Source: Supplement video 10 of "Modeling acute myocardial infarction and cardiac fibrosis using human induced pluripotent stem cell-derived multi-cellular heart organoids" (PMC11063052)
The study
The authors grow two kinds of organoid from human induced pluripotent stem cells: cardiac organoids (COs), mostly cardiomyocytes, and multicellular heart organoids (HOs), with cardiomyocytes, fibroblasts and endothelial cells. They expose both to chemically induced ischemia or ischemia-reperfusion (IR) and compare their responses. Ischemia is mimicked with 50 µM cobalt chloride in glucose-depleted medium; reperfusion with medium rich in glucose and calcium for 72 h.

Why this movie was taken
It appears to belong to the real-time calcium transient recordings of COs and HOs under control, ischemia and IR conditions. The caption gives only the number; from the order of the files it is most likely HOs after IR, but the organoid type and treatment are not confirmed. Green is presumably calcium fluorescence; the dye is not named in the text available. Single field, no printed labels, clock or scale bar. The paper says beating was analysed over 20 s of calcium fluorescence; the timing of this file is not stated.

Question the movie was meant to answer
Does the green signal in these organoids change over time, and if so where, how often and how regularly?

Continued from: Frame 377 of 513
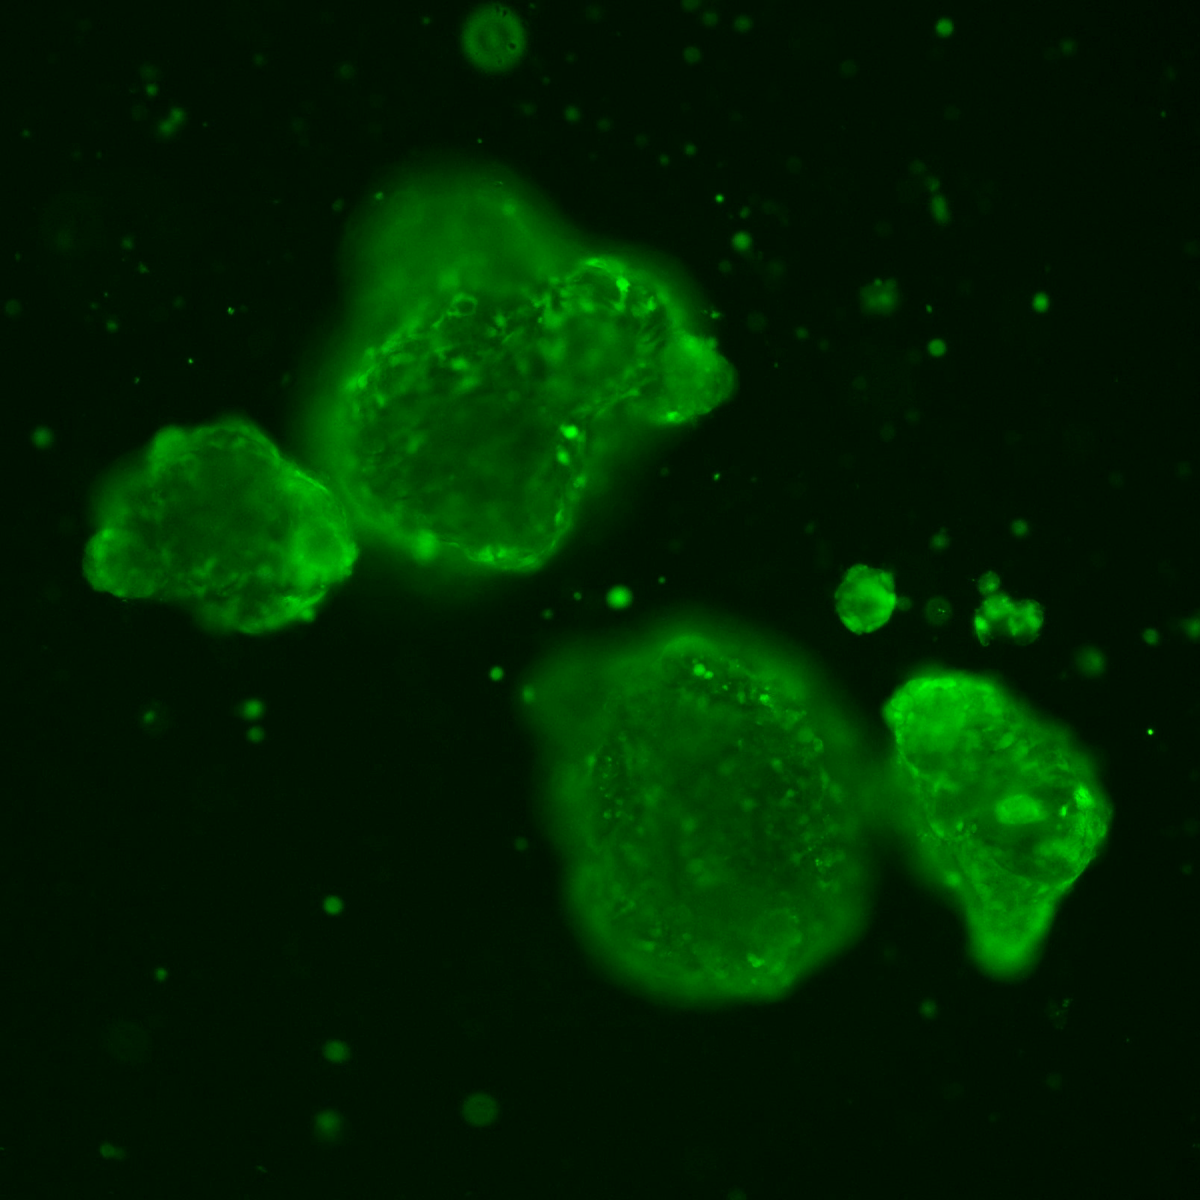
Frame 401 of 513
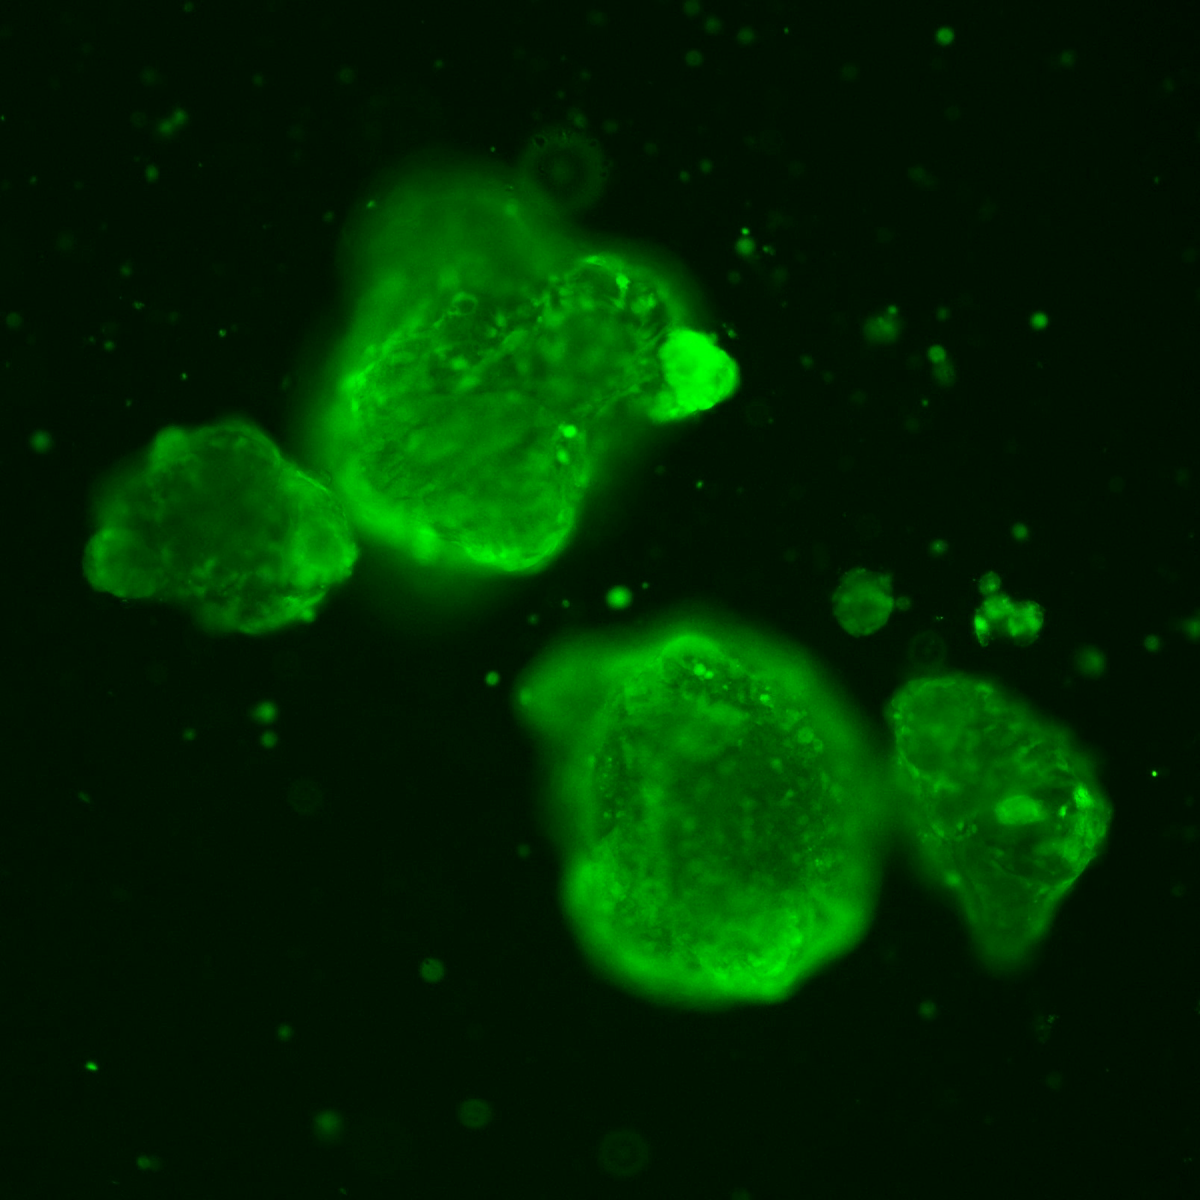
The largest organoid fires again at frame 397, about 86 frames after its last upstroke, so its pacemaker stays slow but consistent. Its side lobe brightens slightly at frames 395 and 396, before the body does, and by 397 it is nearly at peak while the body is about three quarters risen, so the lobe again probably leads. Aligned strands emerge in the body once more.

The larger lower organoid fires next, by frame 400, about 63 frames after its last beat. Calcium fills the rim, side lobe and lower end, while the patch beside its centre stays dim. The two organoids are separated and their lag has varied, so the close timing is probably coincidence. Its smaller neighbour, largely cleared by 381, stays at rest, although its next beat is nearly due.

In the smaller upper organoid, the outer lobe is at rest. The end facing the largest keeps its steady glow and blurs and brightens slightly as that neighbour fires, probably from the neighbour's out-of-focus light. It therefore still looks like persistent dye or non-cycling cells. The free round cluster clears by 389.

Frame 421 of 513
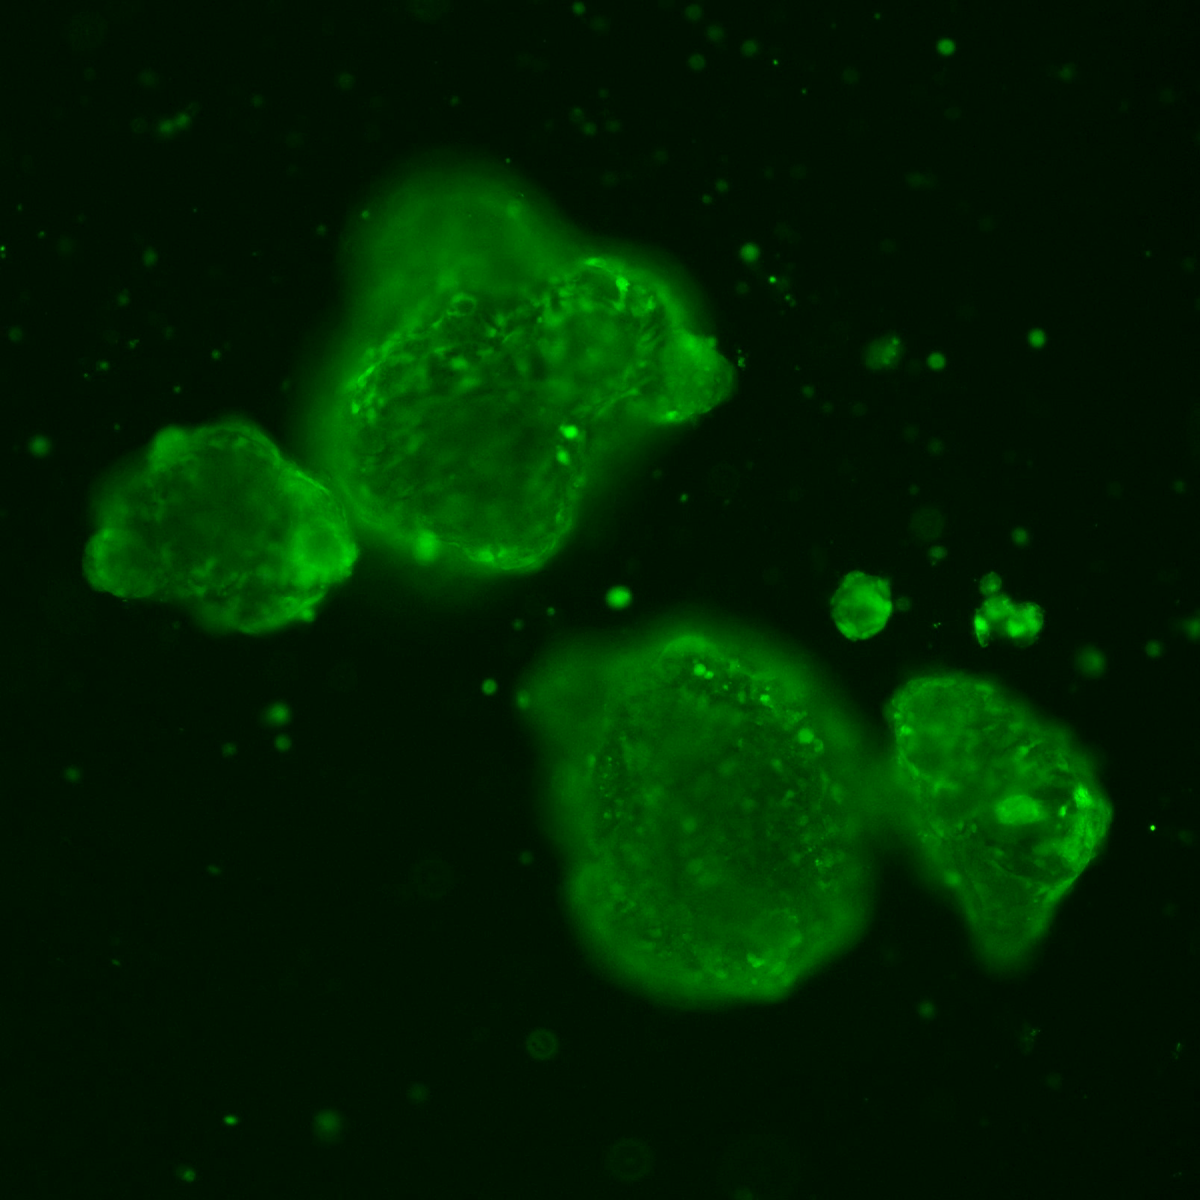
Three more tissues fire almost together just after the largest and larger lower organoids, so all five beating units start a transient between about frames 397 and 403. The smaller upper organoid, smaller lower organoid and free round cluster are at rest at frame 401 and lit by 404. They have no visible link across the gaps, and each beat fits that tissue's usual spacing, so independent rhythms probably coincided, though a shared disturbance cannot be excluded. In the lower pair, conduction could also align this one beat, but earlier beats argue against it.

Clearance then pulls them apart. The smaller upper organoid loses about half of its glow by 408 and reaches rest by about 413 to 420, in line with its earlier beats. The largest organoid's side lobe again clears first, mostly by 408, while its body takes until 413–420. The lower organoids dim mainly after 411. The free cluster is still bright at 421, showing its long transient again. Images repeat for five to eight frames here, so none of these times is exact.

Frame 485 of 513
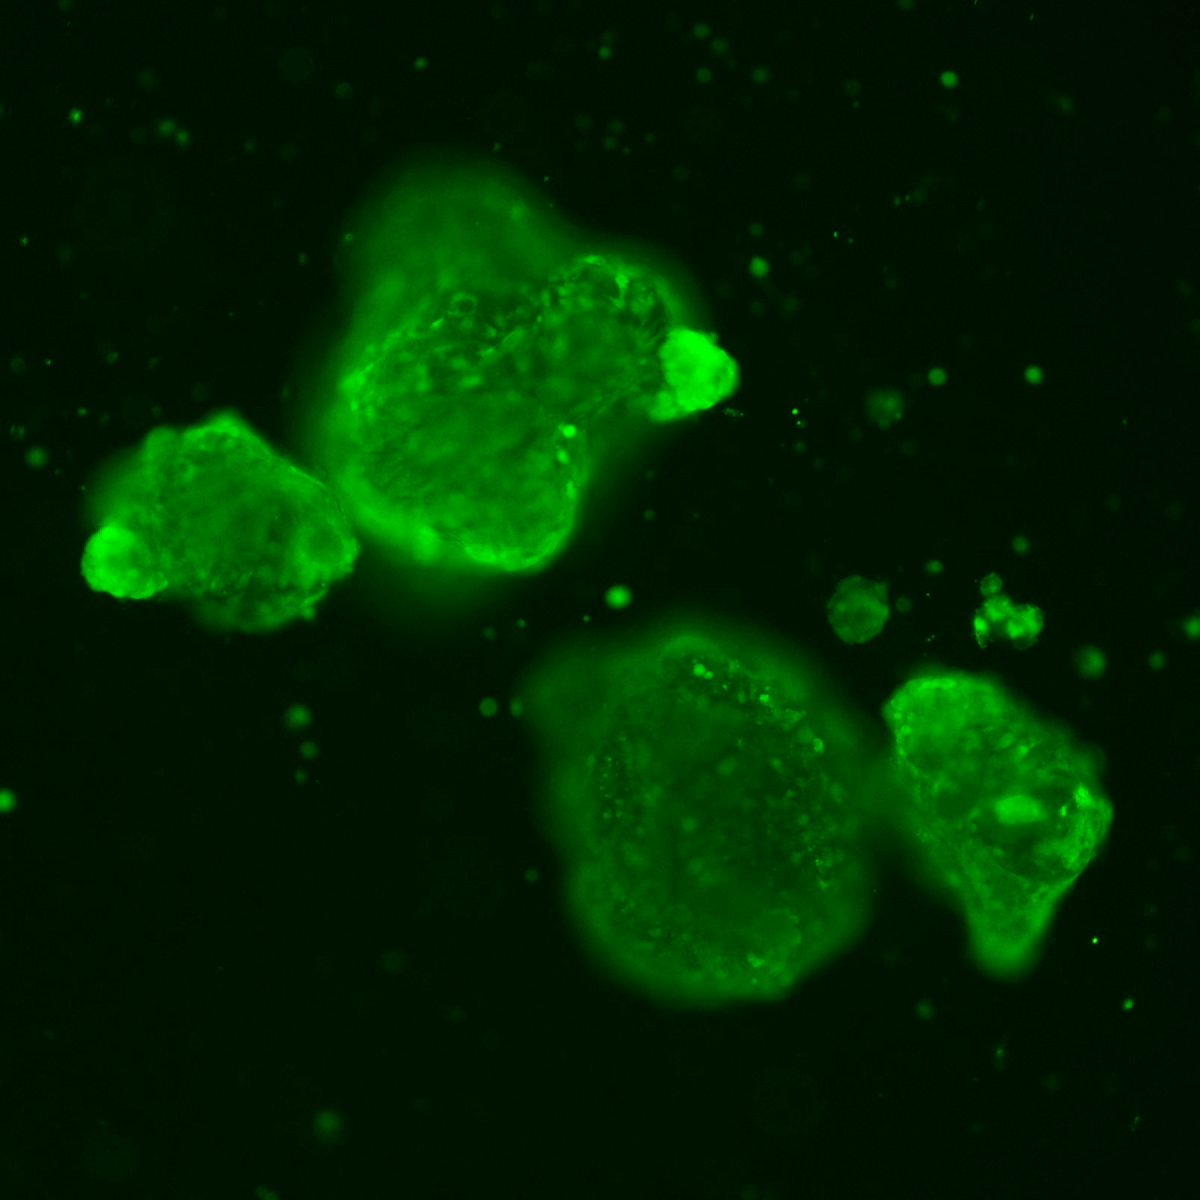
The organoids settle back into separate rhythms, so the near-alignment around frame 404 was probably a passing coincidence. The smaller lower organoid shows where its beat begins: by frame 432 its tapering tip, the end away from the free clusters, is about 40% risen while the cluster end has barely brightened, and the whole organoid is lit by 440. The same order returns at frames 475 and 477. The smaller upper organoid fires at 440 and 482. Both average roughly 37–40 frames per cycle, yet they sit in different pairs, so similar pacemaker rates explain the match better than coupling does.

The larger lower organoid rests at 442 and fires by 453, about 53 frames after its last beat. The rim farthest from the other pair again brightens first, at about frame 450. It clears slowly and stays at rest at 485 while its touching neighbour fires. The free round cluster fires by 442 but is quiet at 485, breaking its run of shared windows with the smaller upper organoid.

The largest organoid fires at 477, about 80 frames after its last upstroke. Lobe and body are both bright when first seen, so this beat cannot show which leads. In the smaller upper organoid, the inner end shifts and dims by a percent or two as the rest fires, so contraction probably explains its changes.

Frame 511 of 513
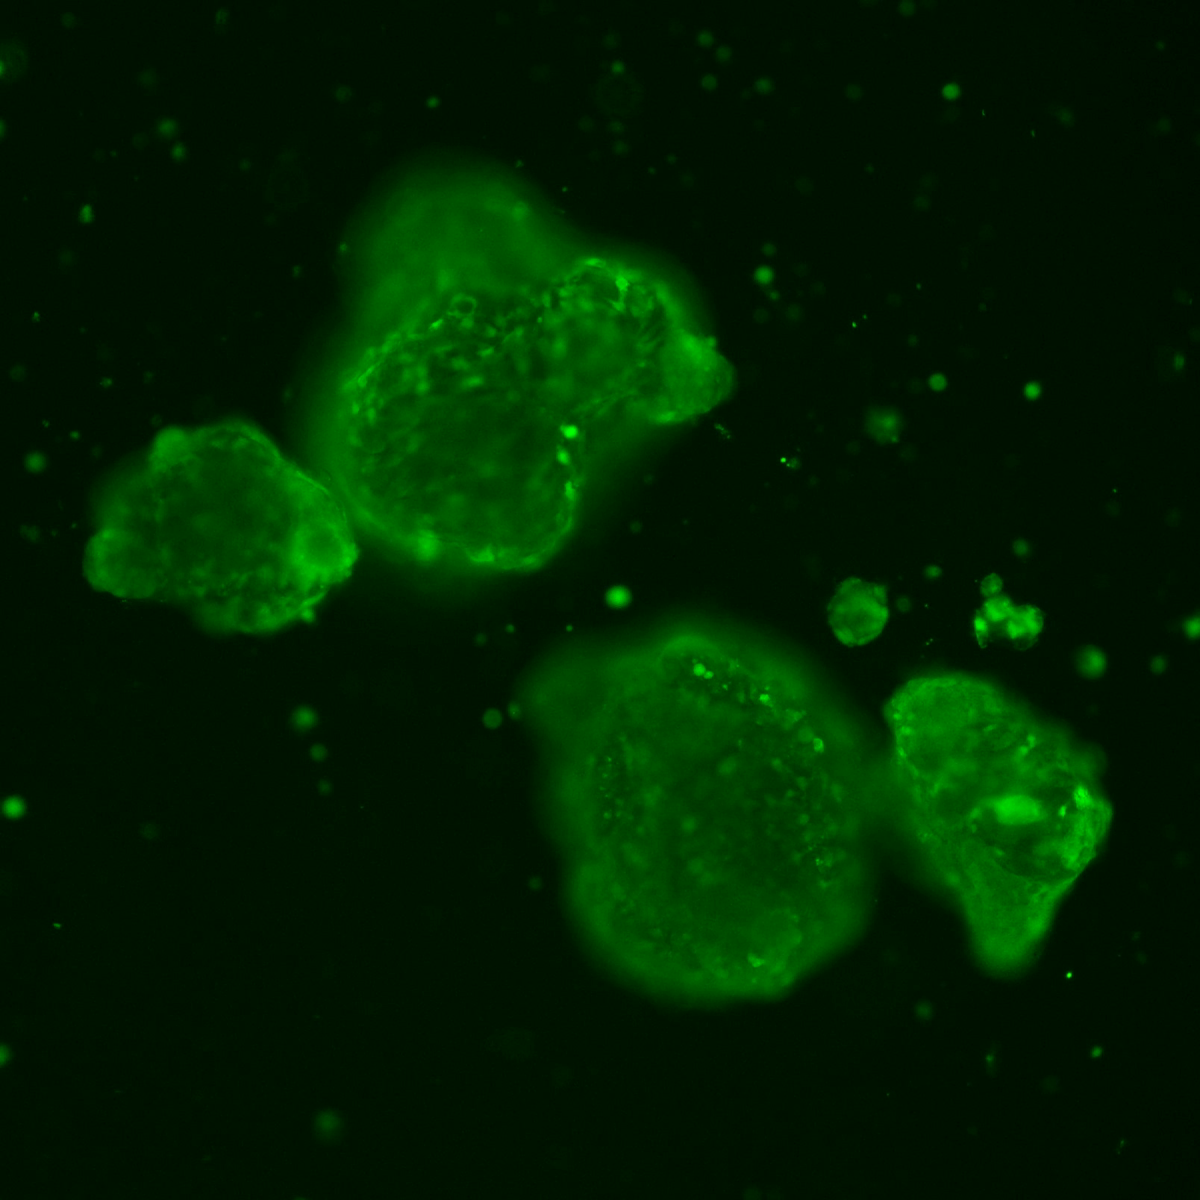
The smaller lower organoid starts one more beat as the recording ends, while the other three organoids rest. It clears its previous transient by about frame 498, stays dark to 510, then brightens at 511, most strongly at the tapering tip that led its last two beats. This comes about 34 frames after its last upstroke, close to its usual cycle. Its larger neighbour has rested at least 58 frames since its last upstroke, longer than its short cycles but not yet beyond its longest, so nothing crosses their contact here either.

The other organoids clear at their own rates. In the smaller upper organoid, the outer lobe and body fade by about frame 494, its peaked margin flattens, and its inner end shifts back and sharpens, supporting contraction and refocusing over slow calcium handling there. The largest organoid's side lobe is down to about a quarter of its rise by 494, while its body takes until roughly 502–507, so the lobe again recovers first.

The free round cluster fires at 488, about 48 frames after its last upstroke, and holds its transient until about 509 before it dims. The treatment remains unconfirmed, so none of these rhythms can be tied to ischemia-reperfusion.

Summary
These human iPSC-derived heart tissues generate spontaneous, repeating calcium transients. In cardiomyocytes, an action potential opens L-type channels, ryanodine receptors release stored calcium, and SERCA and the sodium-calcium exchanger clear it. The dye is presumed, and it does not distinguish these steps. All four organoids and one free round cluster cycled throughout, with fast rises and slower falls, and each kept its own clock. The smaller lower organoid fired every 35–40 frames (mean 37), the smaller upper every 37–44 (41), the free cluster every 37–48 (43) and the largest every 80–93 (87). The larger lower organoid fired at 9, 59, 109, 175, 223, 288, 337, 400 and 453: two 50-frame cycles, then long ones of 63–66 alternating with short ones of 48–53. Near-alignments at frames 223 and 397–403 dissolved again, which fits independent pacemakers. Beats repeatedly rose first at one place: the largest organoid's side lobe, the larger lower one's rim farthest from the other pair, and the smaller lower one's tapering tip. The upper pair visibly contracted with each beat; the lower pair hardly moved in the image plane despite large transients, perhaps from weaker or out-of-plane contraction. Resting and peak signal both drifted down slowly, probably from bleaching.

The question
Yes, the signal changes, and the movie answers clearly that it does and where. Frames 1, 59 and 311 show different organoids or regions lit in turn, while frame 131 shows most near rest. The irregular free cluster shows no transients, arguing against changing illumination. Frequency and regularity are answered in frames: both smaller organoids are regular, the largest is slow but consistent, and the larger lower one is uneven. Images repeat, for up to about 15 frames, so single intervals are uncertain by a few frames. Without confirmed timing, I cannot give beats per minute. Without confirmed organoid type, treatment or a matched control, the uneven rhythm cannot be attributed to ischemia-reperfusion.

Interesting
First, the largest organoid's side lobe fires before the body (frames 43–46, 136–139, 311) and clears first. Between beats its resting signal creeps up while the body's falls. Diastolic calcium release helps time the next beat in sinoatrial cells (PMC5612473), so the lobe may hold pacemaker-like cardiomyocytes. Confidence is moderate, since slower release in the body, or the lobe refilling after contraction, could look similar. Fast voltage and calcium imaging, lobe removal and HCN4 staining would test it.

Second, touching organoids do not capture each other: the smaller lower one fired at 146 and 259 while its neighbour stayed at rest. Directly touching cardiomyocytes can synchronise within dozens of minutes (PMC8313529), so this contact may be recent or lack functional gap junctions. I am confident beats did not cross, less so about the cause. Pacing one organoid while recording the other, with connexin-43 staining, would test it.

Third, the larger lower organoid's cycles alternate long and short after frame 109 while its neighbour stays regular in the same medium. An unstable pacemaker could do this. So could weak influence from the neighbour that shifts beats without triggering them: in iPSC-cardiomyocyte spheroids, a stimulus changes the cycle length according to its phase (PMC12900431). Six intervals cannot separate these. I am confident of the alternation, not its mechanism. Longer recordings before and after separating the two would test it.

